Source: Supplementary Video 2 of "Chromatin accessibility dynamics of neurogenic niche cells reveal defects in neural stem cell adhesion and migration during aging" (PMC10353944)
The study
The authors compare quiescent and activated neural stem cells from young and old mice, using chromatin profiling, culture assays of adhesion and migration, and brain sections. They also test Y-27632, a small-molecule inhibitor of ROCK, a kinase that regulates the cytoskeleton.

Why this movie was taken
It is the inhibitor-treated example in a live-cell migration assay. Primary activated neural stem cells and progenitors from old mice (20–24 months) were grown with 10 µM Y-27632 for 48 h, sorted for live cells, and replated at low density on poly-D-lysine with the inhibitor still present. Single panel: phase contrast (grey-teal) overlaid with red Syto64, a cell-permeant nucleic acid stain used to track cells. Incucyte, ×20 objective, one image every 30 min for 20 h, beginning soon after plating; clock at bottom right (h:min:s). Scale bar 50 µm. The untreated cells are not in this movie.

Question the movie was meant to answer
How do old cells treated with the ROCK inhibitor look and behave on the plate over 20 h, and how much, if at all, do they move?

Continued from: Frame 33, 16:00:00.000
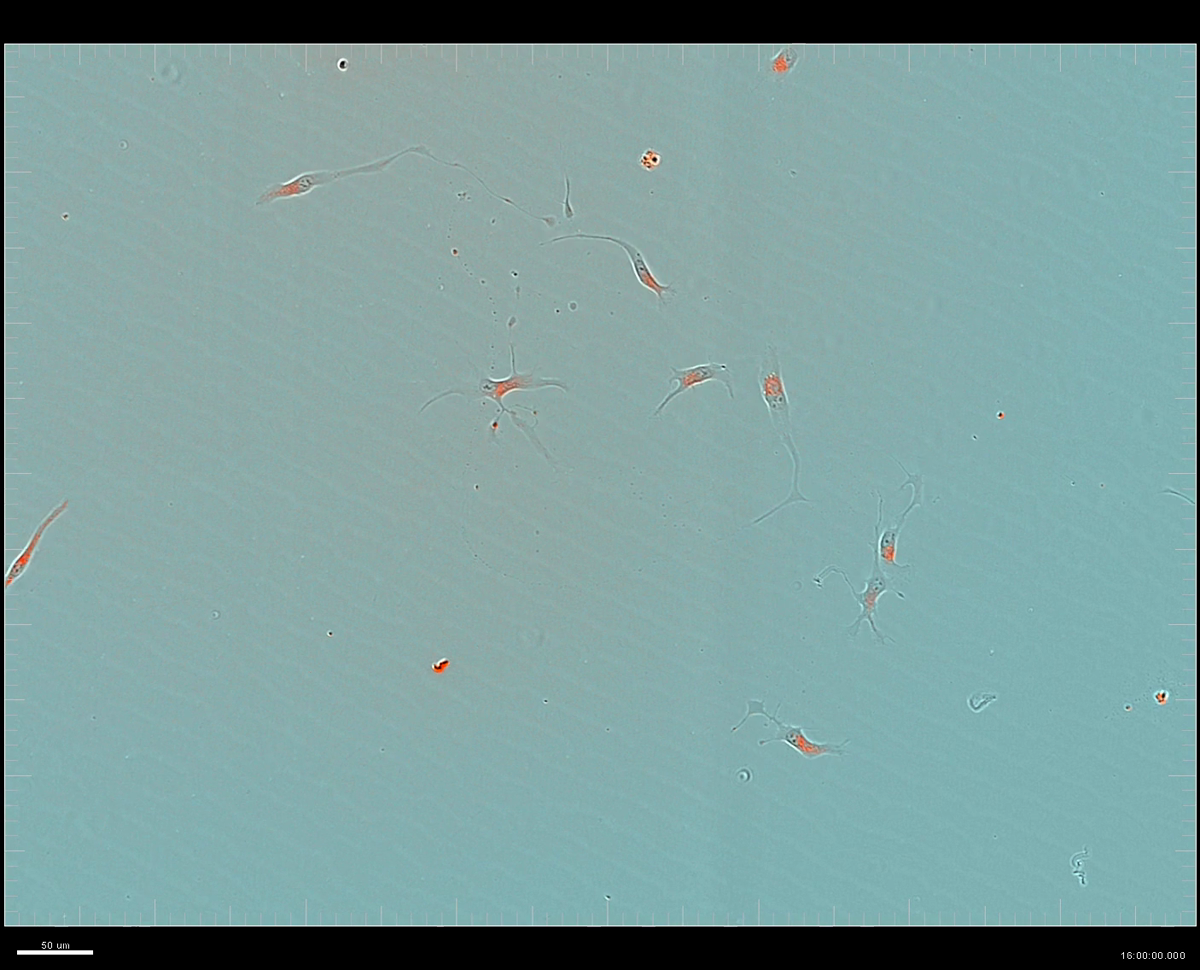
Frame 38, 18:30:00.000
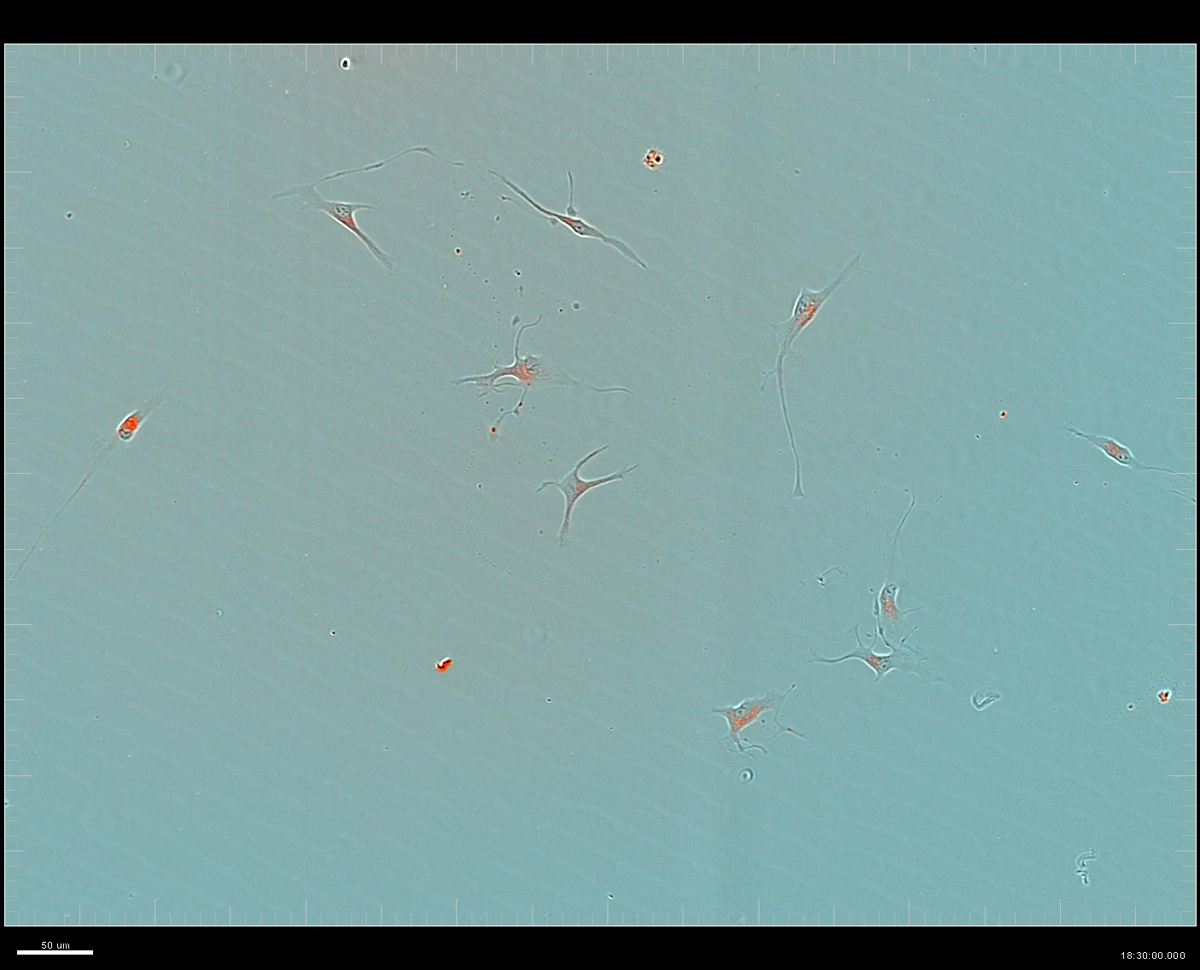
Back-tracking along attached processes now explains much of the movement: old tails act as return routes as well as tethers. The upper cell with the tail beside the upright stump gains about 45 µm by 17:00, then reverses at a steady 30–35 µm per half hour, almost 100 µm, back along that tail to the stump. One member of the abutting pair darts about 65 µm toward a second piece of debris between 16:30 and 17:30, drawing out a tail, then returns most of the way. Membrane tension, residual contractility or repolarisation could drive these returns.

Turning still begins with cytoplasm. The long-tailed upper cell swings its Syto64 signal from its front into a new branch at 17:30, and its granular soma follows by 18:30 as the abandoned tail breaks up.

The first mover advances about 55 µm, resorbing its junction's side arm while its rear tip stays at the fork. Its neighbour covers about 110 µm by 17:30, then turns multipolar and stalls. A newly entered cell slows from nearly 60 µm per half hour to a standstill and rounds up, whether pausing or preparing to divide.

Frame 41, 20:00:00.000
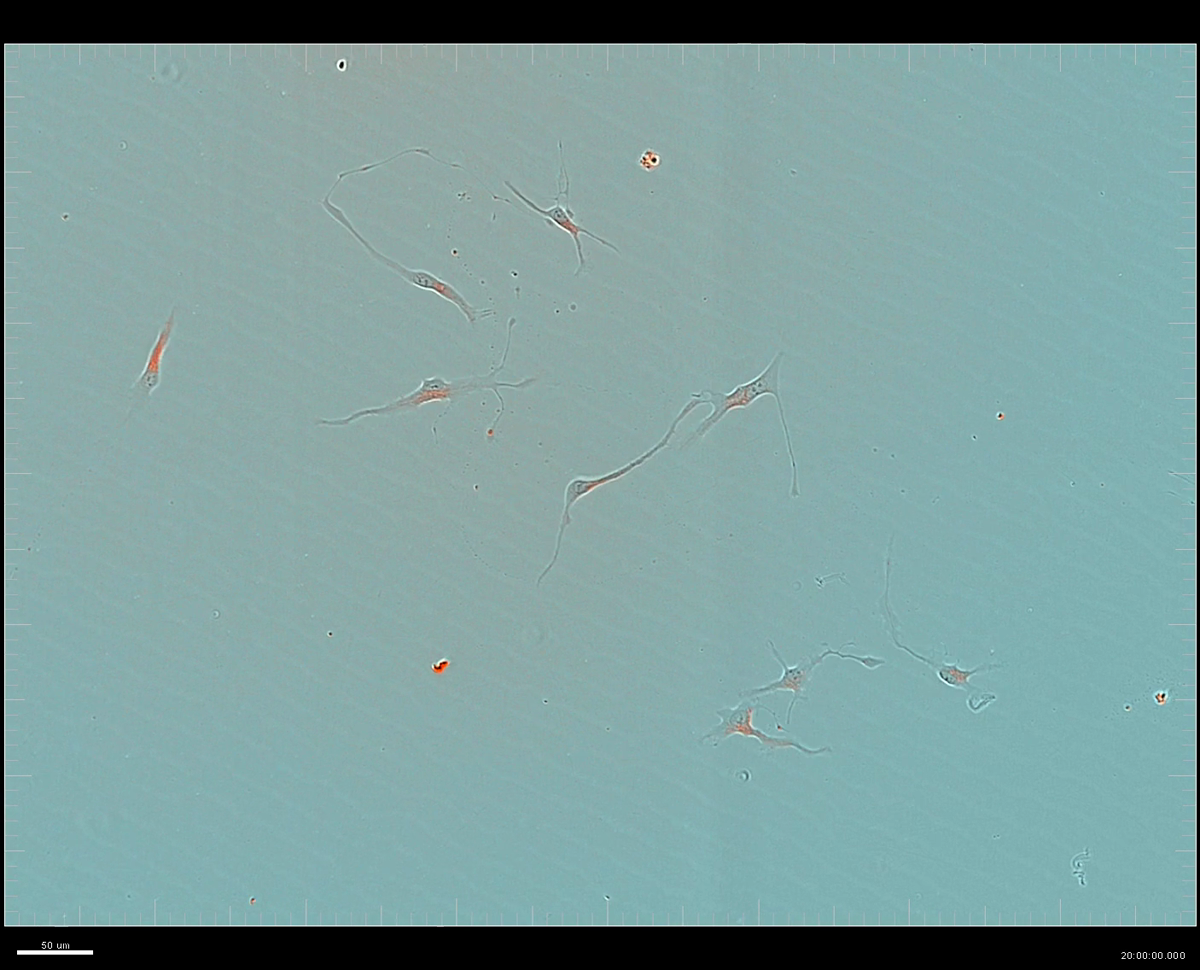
Movement is still vigorous at the end, and cells that had stalled start travelling again. The rounded newcomer repolarises without dividing: Syto64-stained cytoplasm extends first, its tail shortens, then its soma advances about 30 µm after 19:30, so it was pausing. A central multipolar cell consolidates a leading process and advances about 60 µm. Its neighbour becomes bipolar and grows one process to roughly 100 µm, while its soma stays put.

The turned upper cell advances about 30 µm per half hour, then slows. The other upper cell shuttles about 50 µm out past the upright stump and partly back. The first mover, on its straight tail, reverses and enters a new branch, whose tip meets or nearly meets its neighbour's long process at 20:00.

The abutting pair parts within 30 min, each cell moving roughly 45 µm in opposite directions. Judging by its long tail, the one that had stayed behind now runs toward the debris its partner visited earlier, while that partner nears a multipolar cell, so any repulsion is selective.

Old cells thus remain motile under Y-27632, but intermittently and reversibly, with rears often lagging. Whether the drug increased movement cannot be judged without untreated cells.

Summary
These progenitors move in separable steps: a process grows, Syto64-stained material enters it, the granular soma follows, and the rear detaches later or not at all. During the first hour, attached cells mainly reshaped their processes. One cell began moving by 2:00, and from 3:30 to 5:00 another slid about 90 µm along its own process, leaving a stained base behind. By 6:00 a rounded cell had apparently divided, and both products later migrated; by 7:00 another cell had abruptly condensed and died. Between 7:00 and 11:00 most cells advanced on anchored tails, turning by branching, bending or reversing. The first mover's tail neared 300 µm, then shortened between 13:00 and 13:30 as parts broke into beads. From 16:00 to 20:00 cells alternated between runs, multipolar pauses and returns along old processes. Y-27632 therefore left enough force for soma advance, apparent division and eventual rear release. Weak contraction, sticky poly-D-lysine or both could explain the persistent tails.

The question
Old activated cells treated with Y-27632 become spread, elongated or multipolar, with long, often beaded processes, and most move substantially. The stained mass typically shifted about 10 µm per half hour, with runs of 20–40 µm, the fastest near 60–70 µm, and pauses and reversals, so paths of several hundred micrometres often gave far smaller net displacement. Two compact, probably dead bodies never moved, and a third cell died in place. The movie answers the descriptive question clearly: 0:00 against 5:00 shows the first large advance, 7:00 several movers, 13:30 a cell far from its start with its tail freed, and 20:00 continued activity. Half-hour sampling and cells crossing the field limit exact tracking. This movie alone cannot say whether the inhibitor altered movement. In the paper's companion movie of old cells without the inhibitor, more cells stay compact and rough tracks advance about half as far per half hour, which fits faster movement with drug, but one field of each cannot establish it. Tails of about 100 µm also form there, so long tails are not unique to treated cells.

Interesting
First, Syto64-stained material often separates from a pale granular body and enters the new front first, most clearly at 7:00. I read the pale body as the nucleus and the stain as RNA-rich cytoplasm. The separation is clear, but the identities are uncertain: Syto64 also binds DNA, and late in the movie the stain forms a rounded, sharply bounded mass that could itself pass for a nucleus. H2B-GFP with a cytoplasmic marker would settle this. In olfactory interneurons, leading-process extension raises membrane tension and activates myosin II behind the soma (PMC11790904); whether that link survives ROCK inhibition here is untested.

Second, cells reuse old processes as return routes (6:30–7:00, 17:00–18:30). Retained adhesions or microtubules may guide reversal, or tension may pull the soma back. The returns are clear, the mechanism a guess. Laser-cutting tails and imaging microtubules and adhesions would separate these.

Third, cells leave stained remnants and beaded tracks (5:00, 7:00, 13:30), and one departed cell's tail shrank to a stump that stayed for hours. They may be shed cytoplasm containing RNA, or simply torn tails. Shedding is fairly convincing, any function speculative. Membrane labelling, RNA imaging and comparing laminin with poly-D-lysine, with and without inhibitor, would test this.

